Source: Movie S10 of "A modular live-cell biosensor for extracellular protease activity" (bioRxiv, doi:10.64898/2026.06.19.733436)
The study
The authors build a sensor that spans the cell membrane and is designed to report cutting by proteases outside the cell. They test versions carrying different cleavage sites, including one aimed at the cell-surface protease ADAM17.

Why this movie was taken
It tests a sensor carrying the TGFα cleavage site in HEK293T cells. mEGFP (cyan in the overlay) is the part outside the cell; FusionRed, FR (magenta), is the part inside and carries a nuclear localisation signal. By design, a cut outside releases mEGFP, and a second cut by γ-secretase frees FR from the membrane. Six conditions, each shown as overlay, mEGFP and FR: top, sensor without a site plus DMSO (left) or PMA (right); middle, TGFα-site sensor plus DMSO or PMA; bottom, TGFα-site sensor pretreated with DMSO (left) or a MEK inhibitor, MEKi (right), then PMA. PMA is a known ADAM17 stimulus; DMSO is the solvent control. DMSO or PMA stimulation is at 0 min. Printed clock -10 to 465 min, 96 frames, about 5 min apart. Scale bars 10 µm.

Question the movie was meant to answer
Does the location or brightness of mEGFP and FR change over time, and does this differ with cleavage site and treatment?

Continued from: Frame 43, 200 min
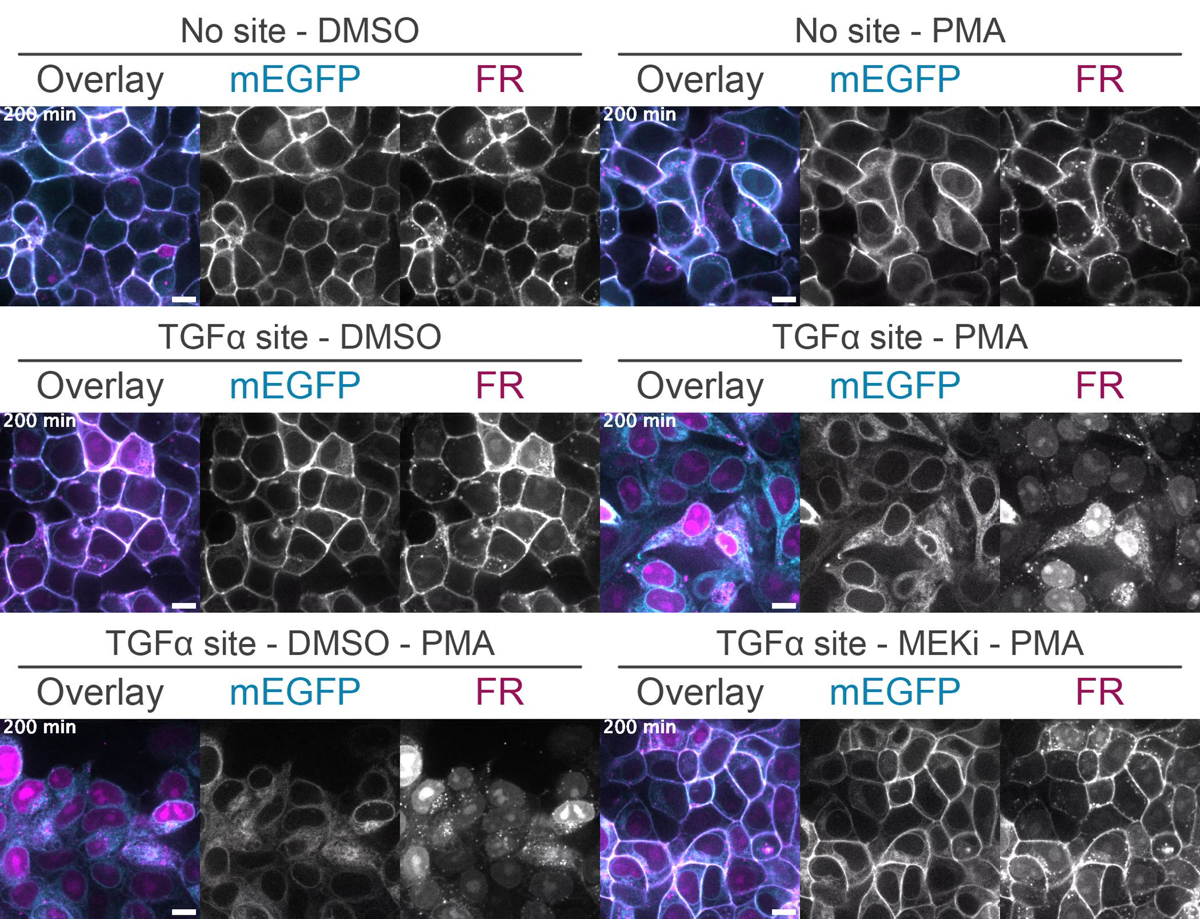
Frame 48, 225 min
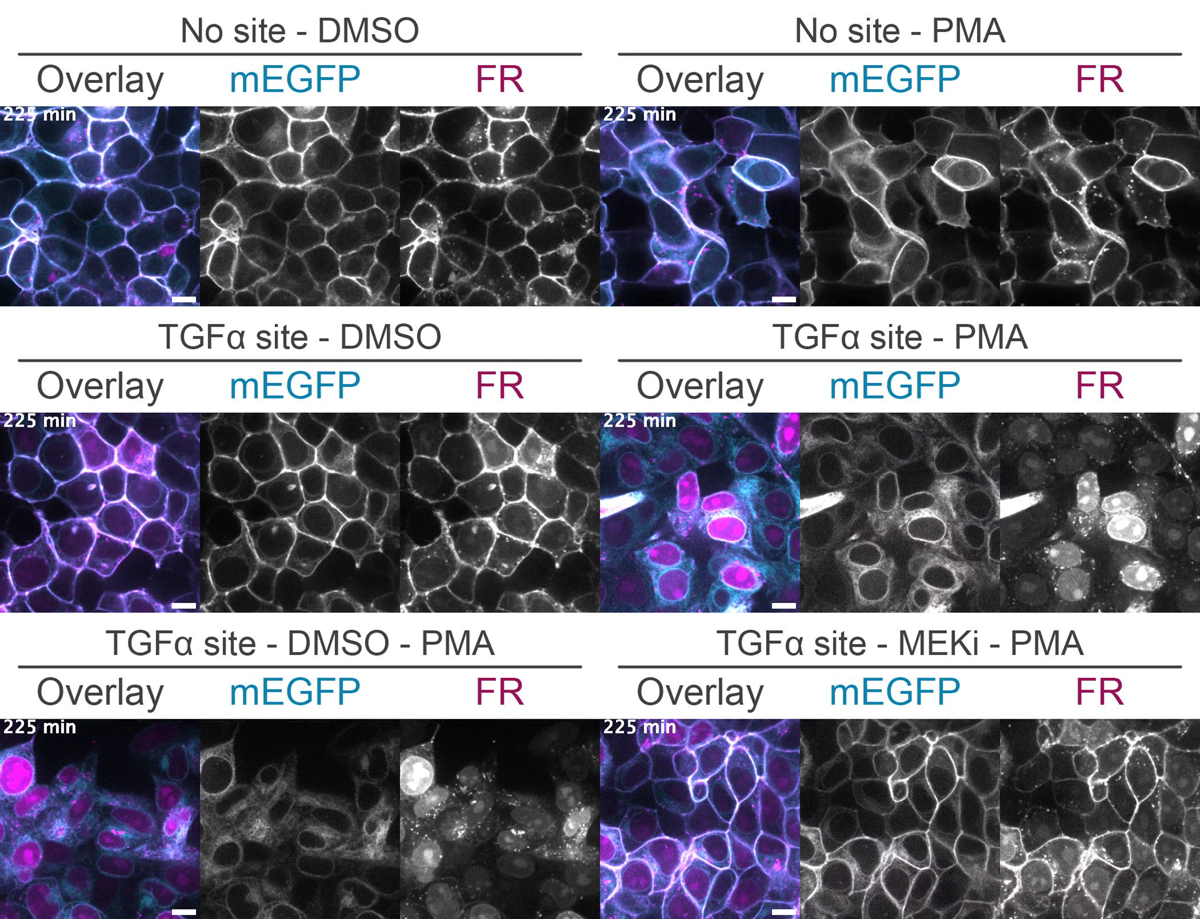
The cleavage plateau continues, while the neighbouring nucleus in TGFα-site cells given PMA enlarges into a smooth, FR-filled oval with a sharp mEGFP rim, supporting my reading that it was entering focus. Another FR-bright nucleus emerges beside it, and one appears below where only reticular mEGFP and puncta had been visible. These are probably cells shifting in depth, not new waves of import. At the field's edge, a very bright cell sends a tapering process inward from about 205 min. After DMSO pretreatment, the bright nucleus that was passing out of view is now gone, with puncta and reticular mEGFP in its place. Borders stay largely cleared in both groups.

PMA also appears to loosen cell packing independently of the sensor: no-site cells stretch and separate, yet keep both markers along even their newly elongated borders. MEKi-treated cells elongate but remain a connected sheet with strong borders. Their nuclear FR stays modest except in one FR-bright nucleus now cut off by the edge of the field, so release under the inhibitor varies between cells. MEK may contribute to the loosening as well as to shedding, though one field cannot establish that. DMSO-only cells remain packed and largely unchanged.

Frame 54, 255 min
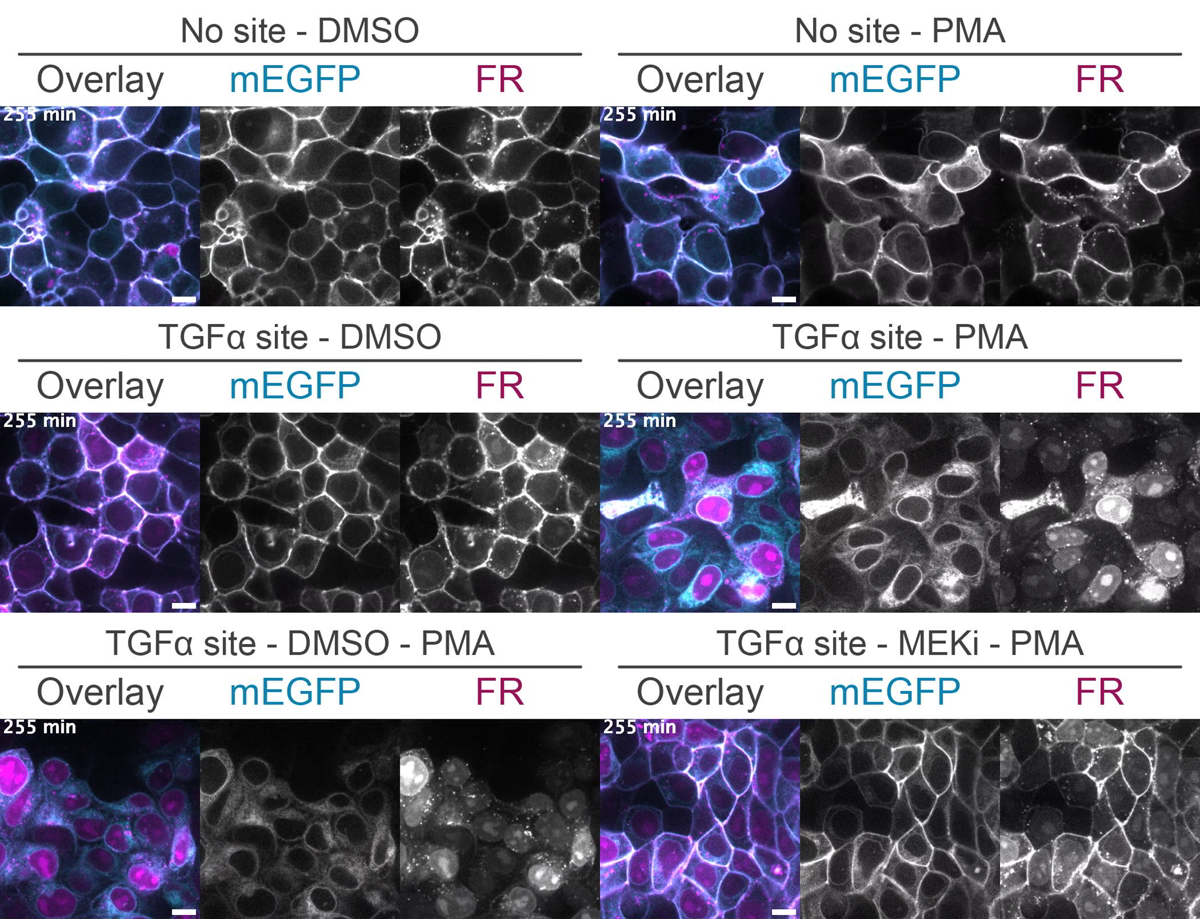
The cleavage response of the TGFα-site sensor stays at its plateau while the cells around it keep moving. In both uninhibited PMA groups, borders remain cleared, FR fills nuclei and nucleoli, and mEGFP stays in the nuclear rim and reticular ER. In the PMA-alone group, the process reaching in from the field's edge becomes a thick rod by 240 min and flares at its tip by 250 to 255 min. Both markers are so bright in it that border and interior cannot be told apart, so it probably holds a large internal sensor pool in a high expressor rather than sensor protected from cutting.

No-site cells under PMA form new contacts, then stretch again with gaps between them, and both markers still trace their edges.

TGFα-site DMSO cells now loosen too: some round up and a dark wedge, probably a gap, opens between them, yet their borders persist without a general nuclear FR rise. Loosening is therefore not unique to PMA, which weakens my earlier suggestion of a PMA or MEK effect. In no-site DMSO cells, small double-labelled rings cluster, perhaps vacuoles or blebs of a stressed cell. MEKi-treated cells keep strong borders, and the FR-bright nucleus stays at the field's edge.

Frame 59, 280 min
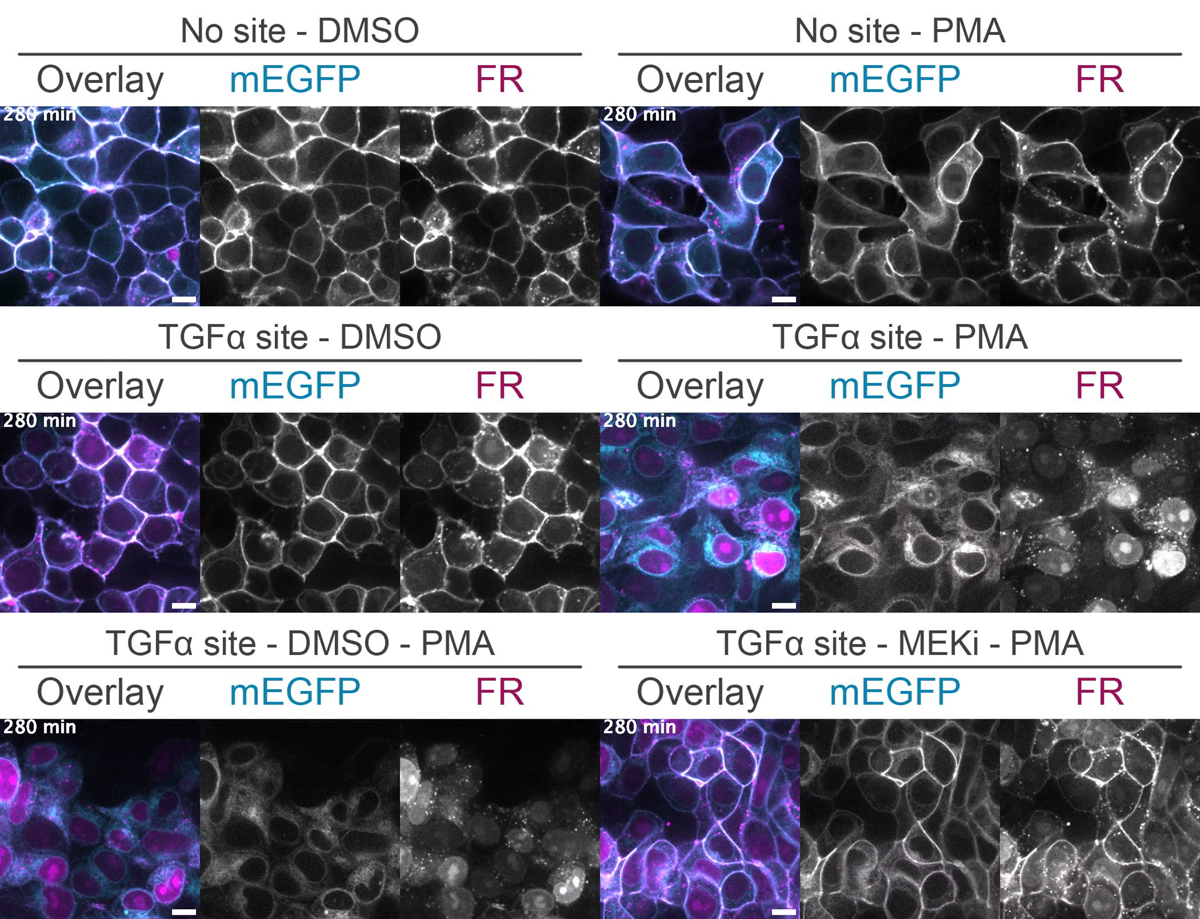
The system holds the same split between cleaved and intact sensor while cells keep remodelling. In TGFα-site cells given PMA, alone or after DMSO, borders stay cleared, FR remains in nuclei and nucleoli, and mEGFP stays in the reticular, ER-like pool. The rod-like process thins by 260 to 265 min, leaving a compact body rich in FR puncta, so it probably retracted or left focus. The very bright nucleus nearby loses its sharp rim as reticular mEGFP covers it, while another FR-filled nucleus sharpens below. These opposite changes fit cells shifting in depth, not export or fresh import.

No-site cells under PMA stretch as the brightest one elongates and trails a thin process, yet both markers still trace their edges. TGFα-site DMSO cells keep their gap. One of the cells that had rounded beside it shows a folded nuclear outline again by 275 to 280 min, perhaps on leaving mitosis, and its borders still hold both markers.

MEKi-treated cells mostly keep their borders. A lower group shows softer edges and moderate nuclear FR, perhaps slow residual cutting, but a change in focus could also explain it.

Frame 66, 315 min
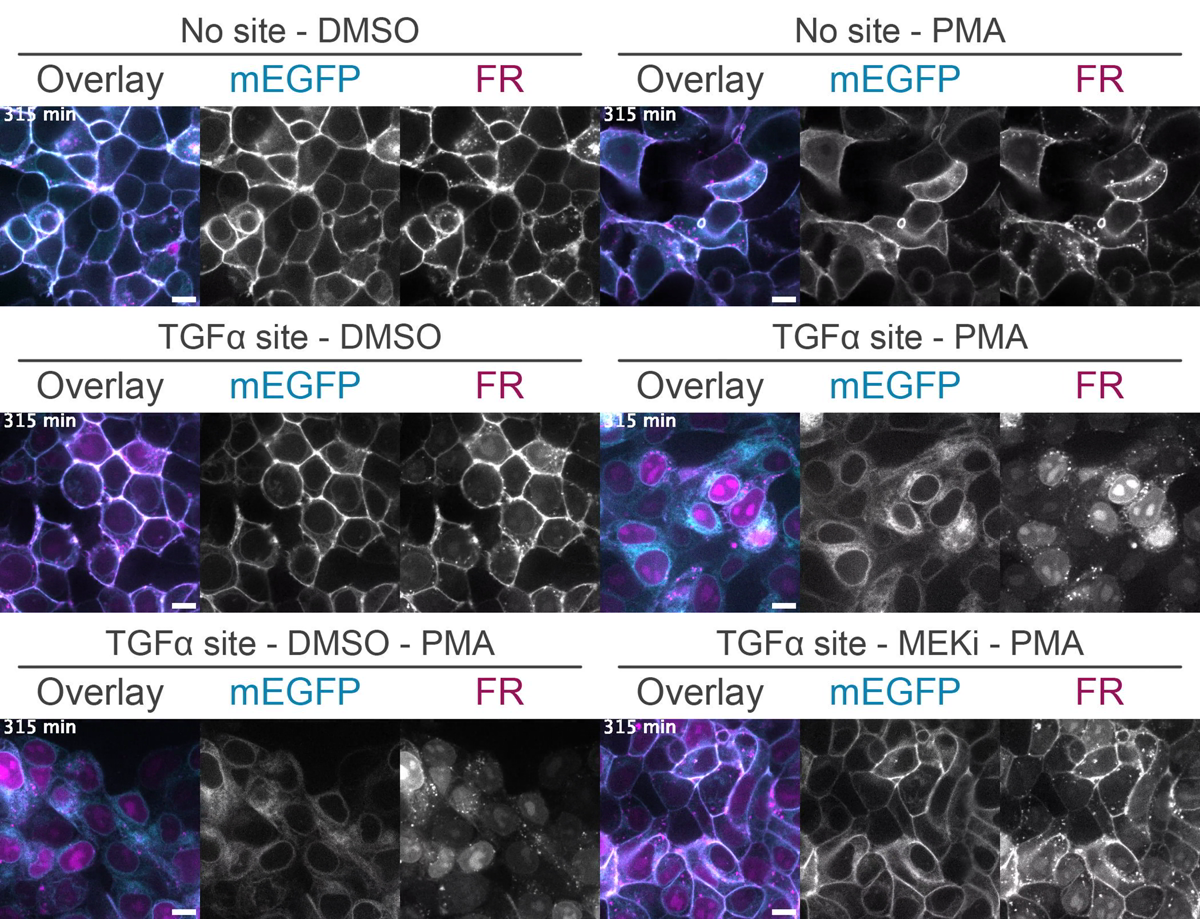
The cleaved and intact states both hold, while cell movement changes which compartments are in view. In TGFα-site cells given PMA, the nucleus previously covered by reticular mEGFP regains a sharp rim and FR-bright nucleoli by 300 min, whereas the very bright FR nucleus below gives way to reticular mEGFP and FR puncta by 315 min. This return supports movement in depth rather than export or fresh import. Borders stay cleared here and after DMSO pretreatment.

No-site cells under PMA pull apart: the brightest cell loses its thin process and bends into a crescent as a gap opens beside it. A small double-labelled ring appears near a contact by 300 min, perhaps a membrane fold or a young macropinosome. Even so, FR stays with mEGFP at cell edges.

In the MEKi-treated lower group, distinct borders are visible again, so their earlier softness was probably focus or shape. Moderate FR in some nuclei still allows slow residual cutting. TGFα-site DMSO cells keep their gap and their borders. One cell beside it starts to round up by 310 to 315 min and its nuclear outline breaks up, as at entry into mitosis, with both markers still at its edge.

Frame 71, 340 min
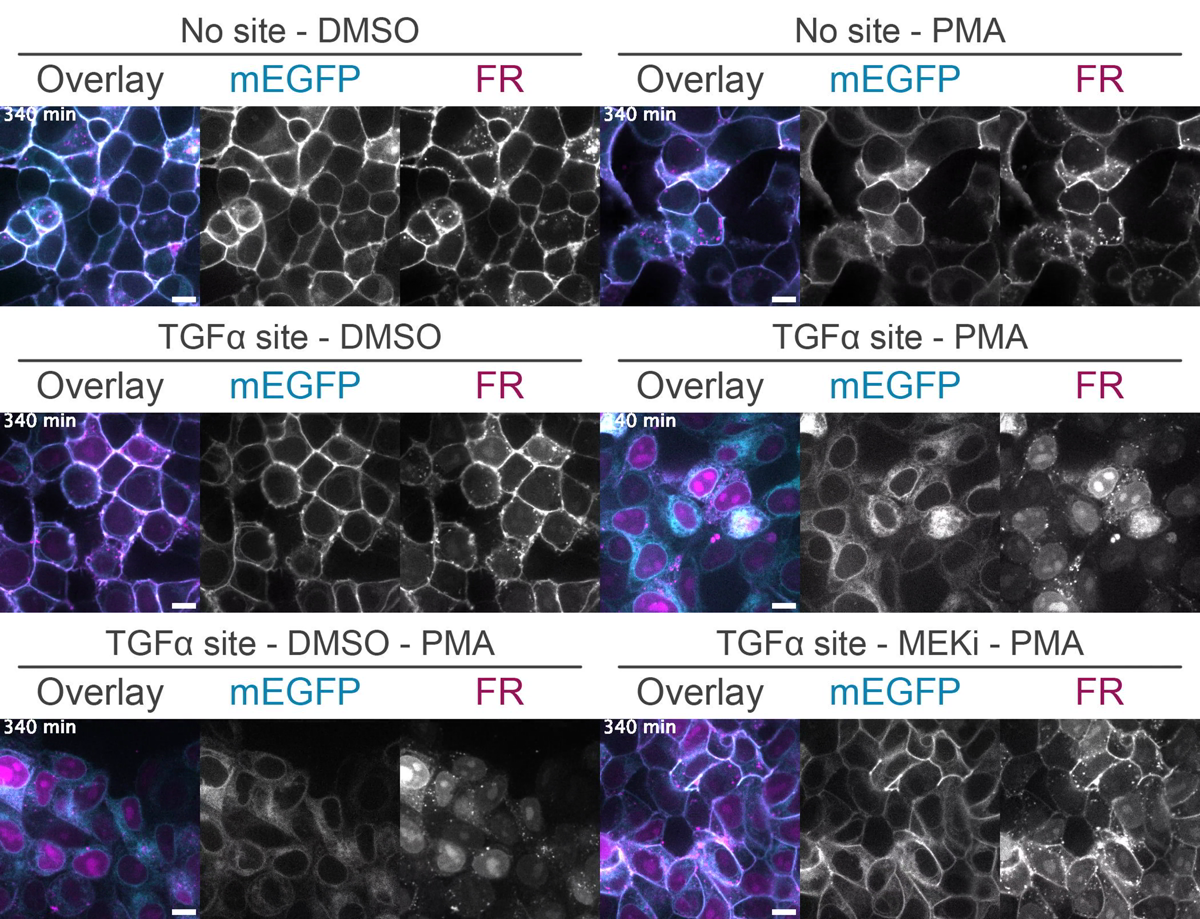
The cleaved and intact states hold while no-site cells under PMA rebuild their contacts. The crescent-shaped bright cell flattens against a rounded neighbour above and a second cell below, and by 340 min these cells form a chain with wide gaps on either side. The lower cell goes from rounded to angular by 335 to 340 min, as if pulled taut by its contacts. Both markers stay on these changing borders. The small double-labelled ring is gone by 320 min, so it was short-lived or left focus; its fate is unclear.

The TGFα-site DMSO cell beside the gap is a smooth sphere without a nuclear outline from 320 to 340 min, probably in mitosis, and keeps mEGFP and FR all round its edge.

In TGFα-site cells given PMA, alone or after DMSO, FR stays in nuclei and nucleoli and borders stay cleared. The very bright cell still shows reticular mEGFP and FR puncta, so its nucleus has not returned to view.

MEKi-treated cells keep many strong borders, and several nuclei in the lower group still show moderate FR. This fits slow basal or MEK-independent cutting, though cell movement could also expose them.

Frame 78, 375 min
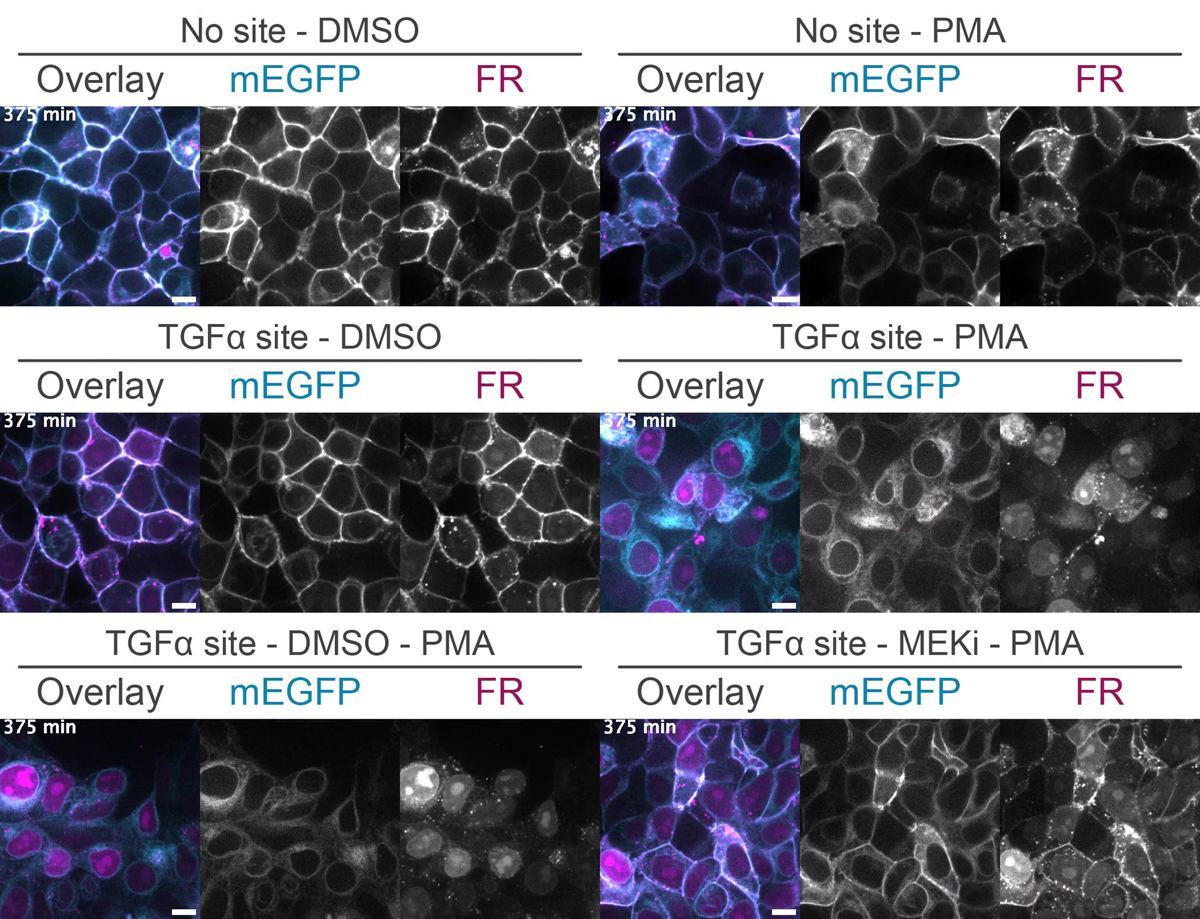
The main event is a division in TGFα-site cells without PMA. The rounded DMSO cell is two cells by 345 min, and folded nuclear outlines reappear in the daughters by 355 to 365 min. Both keep mEGFP and FR at their edges, so division does not empty the surface even with the site present. The lower daughter's nucleus becomes slightly more FR-bright by 375 min and the upper one does not, so any mitotic release here is small.

In the MEKi-treated group, the FR-bright nucleus that had been cut off by the field's edge moves into view, so its brightness is not new. Several others hold moderate FR, while many borders keep both markers. This fits slow MEK-independent or basal cutting, strongest perhaps in a high expressor.

In uninhibited TGFα-site cells under PMA, borders stay cleared. One nucleus is replaced by reticular mEGFP, probably through movement in depth, and FR puncta line up along a thin process nearby, perhaps vesicles in a cell extension. After DMSO pretreatment, the brightest nucleus drifts back in from the field's edge, showing intense nucleoli.

No-site cells under PMA stay joined in their chain while the lower cell ruffles. In no-site DMSO cells, a small FR-rich cell present from the start is now a compact body poor in mEGFP, perhaps a dying cell or acidified debris.

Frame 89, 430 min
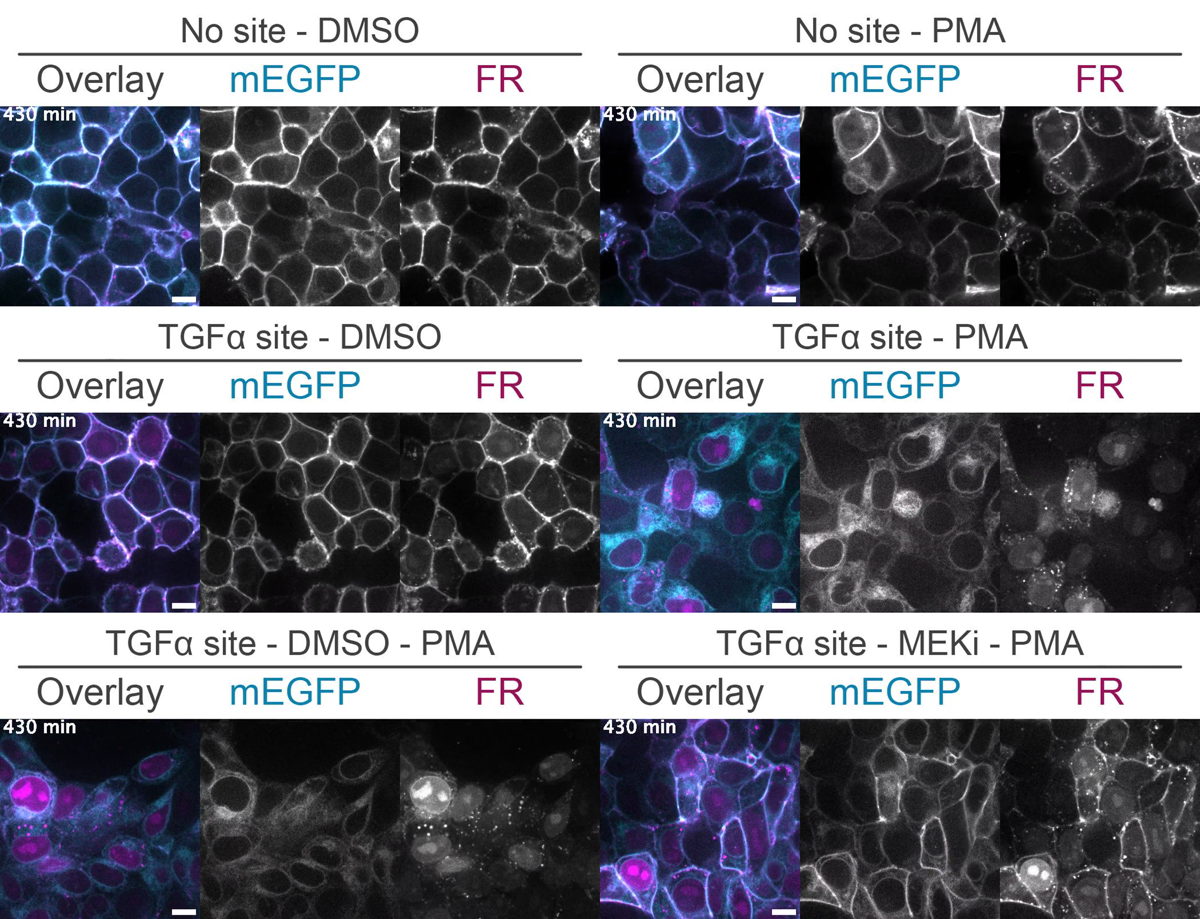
The main new event is another division in TGFα-site DMSO cells. A cell beside the gap loses its nuclear outline and becomes a sphere by 380 min, pinches off a smaller part at 405 min and is two separate cells by 410 min. Both keep mEGFP and FR at their edges and show nuclear rims again by 435 min, so once more division without PMA does not empty the surface of sensor. A neighbour is rounded and ruffled by 430 min, with its fate still open.

In no-site DMSO cells, a large cell ruffles and fills with bright speckles from 385 to 415 min, then shrinks to a small ring by 430 min. It may be dying or leaving the focal plane, and both markers stay together on its membranes.

In TGFα-site cells given PMA, alone or after DMSO, borders stay cleared. The FR-dotted process thins and disappears while a nearby mEGFP-rich cell body rounds up around an FR-rich centre, so it has not been lost. After DMSO pretreatment, cells elongate and the brightest nucleus shows two compact nucleoli.

The bright MEKi-treated nucleus shows two distinct nucleoli, and most neighbours hold only faint to moderate FR within intact borders, so limited release has not become a general response. No-site cells under PMA spread, form a thin bridge, then separate with both markers still at their edges.

